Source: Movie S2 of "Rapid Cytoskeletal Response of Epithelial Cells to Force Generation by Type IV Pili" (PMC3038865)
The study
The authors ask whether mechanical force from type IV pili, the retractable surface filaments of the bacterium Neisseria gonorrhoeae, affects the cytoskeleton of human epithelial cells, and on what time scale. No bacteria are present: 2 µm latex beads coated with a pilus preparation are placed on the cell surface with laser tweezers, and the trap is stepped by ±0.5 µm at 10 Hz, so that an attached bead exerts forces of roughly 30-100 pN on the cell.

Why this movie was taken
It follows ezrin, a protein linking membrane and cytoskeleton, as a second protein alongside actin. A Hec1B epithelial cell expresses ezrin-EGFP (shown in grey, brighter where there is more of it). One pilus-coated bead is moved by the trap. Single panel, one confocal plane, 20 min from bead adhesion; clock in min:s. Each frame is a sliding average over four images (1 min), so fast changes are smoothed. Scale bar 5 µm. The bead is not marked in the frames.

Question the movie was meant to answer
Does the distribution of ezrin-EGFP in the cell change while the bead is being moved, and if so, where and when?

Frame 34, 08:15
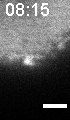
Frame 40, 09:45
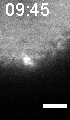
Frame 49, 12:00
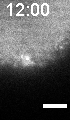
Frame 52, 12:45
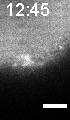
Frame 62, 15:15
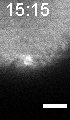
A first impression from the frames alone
The ezrin core stays in nearly the same place for 12 min while the margin around it moves out and in. Seen: from about 08:00 to 20:00 the brightest part of the patch stays within a fraction of a micrometre of one place in the field. Meanwhile its brightness changes strongly and the adjacent margin advances by up to about 1 µm (10:30-12:00) and later draws in (after 17:15). The distant focus, by contrast, shifts along and inward from the margin. Inference: a ruffle or fold carried by the edge should move with it, so a fixed site points to an anchor independent of the margin. A bead held at a fixed mean position by the trap is the obvious candidate; a substrate adhesion is another. This is indirect evidence for the bead's location in a movie that does not mark it.

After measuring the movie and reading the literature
Ezrin patch stays put, but beside the bead
In one cell, a bright ezrin patch stays within about a micrometre of one place for 12 minutes while the nearby cell edge moves outward by about 1-1.6 µm, but the paper's own bead image, whose timing is not given, puts the bead about 1.7 µm to the side, so the patch does not simply mark the bead.

What cannot be tested comes first: there are no trap coordinates, no bead image during the movie and no adhesion marker, so what holds the patch in place is inferred. Everything below is one ezrin patch in one cell, with one actin movie for comparison.

The first reader saw an ezrin patch hold its place while the edge beside it moved, and took this as indirect evidence for where the bead lies. The first half is largely right. From 08:00 to 20:00 the centroid has an SD of 0.1-0.2 µm per axis and a range of 0.5-1.0 µm, most of it after 16:30 when the patch dims. The edge in flanking columns advances 0.95-1.25 µm by 13:00 and ends 0.8-1.4 µm further out than at 08:00. The late withdrawal is only about 0.2 µm. During frames 33-55 two methods agree that the patch does not follow the edge; later they disagree. Patch brightness does follow the edge (r -0.89, -0.72), as do edge width and interior brightness, so a changing optical section may contribute to both. The distant focus is lost by about frame 34, so that contrast is untested.

The second half is only partly supported. The paper marks the bead in Fig 3A. Mapped onto the movie it lies at x 34, y 60.6, where a dark disc is present in the first minute. The patch centroid is more than 1 µm left of that point in 49 of 49 frames, 1.64-1.73 µm on average at three thresholds. The paper's 20 min profile has a dip at the bead's coordinate and its peak about 1.5 µm to the left. In the actin movie the patch lies on the bead point, with a 0.75 µm mean offset. The offset is therefore seen in 1 of 2 movies.

Against an off-centre plaque: the dark disc shifts to x 31 by 3-6 min, and from there the distance is only 1.0-1.1 µm, over 1 µm in 24-30 of 49 frames. During most of the patch's life the disc is not distinguishable from noise, so the bead may have moved. A dark spot at x 33 in the last 75 s argues that it was not left-shifted then.

The likeliest reading is the paper's own force-induced plaque, held near the bead contact but off-centre. The single no-force and no-pili ezrin stills show no such patch. Accumulation at the bead is already published, and ezrin recruitment by gonococci is known. What remains new is a one-bead offset that the recorded transmission channel could settle.

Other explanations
1) Patch under a bead that moved left after the transmission image (25%). For: disc shifts 0.6 µm left in the first 3 min; offset from the shifted disc is only about 1 µm. Against: disc at x 32 by frame 25, dark spot at x 33 in frames 76-81; authors disregarded significantly displaced beads.
2) Structure fixed in the cell or to the substrate, unrelated to the bead (12%). Stationarity alone cannot exclude it. Against: no large patch before about 07:00, although a small spot (contrast up to 1.20, y 64, x 28) borders the disc at about 04:00-05:00.
3) Focus change through a sloping edge, making the moving margin and the brightness changes partly apparent (35% as a contributor, not exclusive). For: edge width, interior brightness and patch contrast all covary with edge position. Against: left and right edges move by different amounts.
4) Ruffle carried by the edge (7%). Against: slope near zero in frames 33-55 by two methods. For: second method follows the edge late.
5) Transmission/fluorescence misregistration explains the offset (10%). Against: the fluorescence disc itself agrees within a pixel in frames 1-5, and the same mapping in S1 lands on its patch.

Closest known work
PMC3038865 (source, opened): nearest. Ezrin and actin accumulate at force-bearing pilus beads and persist to 20 min. Left as new: only the steadiness against a moving edge and the sideways offset, each in one bead.
PMC3556026 (opened, passages): trapped fibronectin beads; vinculin-GFP circles form around an unrestrained bead in about half the cells, and cells displace beads from the trap. Same: cortical protein gathers around, not only under, a bead. Differs: integrin ligand, ring, no ezrin.
PMC8668114 (opened, passages): ezrin and F-actin recruited at adherent gonococci in non-polarized epithelial cells; fixed cells, whole bacteria.
PMC7835802 (opened, passages): 2 µm beads on fibroblasts become enveloped by cytoskeleton; fixed, no pili.
PMC13458072 (abstract opening only, not opened): meningococci reorganise cortical actin after membrane deformation.

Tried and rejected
Neighbour-subtracted centroid: agrees in frames 33-55, then is drawn to the edge; reported as counter-evidence. Fixed and following windows for the distant focus failed after about frame 34. First dark-disc test for frames 31-68 was biased by the bright patch in its ring; with a patch-free half ring most of it fell to null. S1's late dark spot at (55,28) is a different structure from the early disc (63,31). My first draft said bead and patch coincide in S1; they agree in x (0.09 µm) but differ by 0.7 µm in y. It also said interior brightness barely changes; it correlates with edge position. Frame differences in a check are wrong (unsigned wrap-around) and unused. Searches found no report of a plaque displaced from a pilus bead; weak evidence of absence.

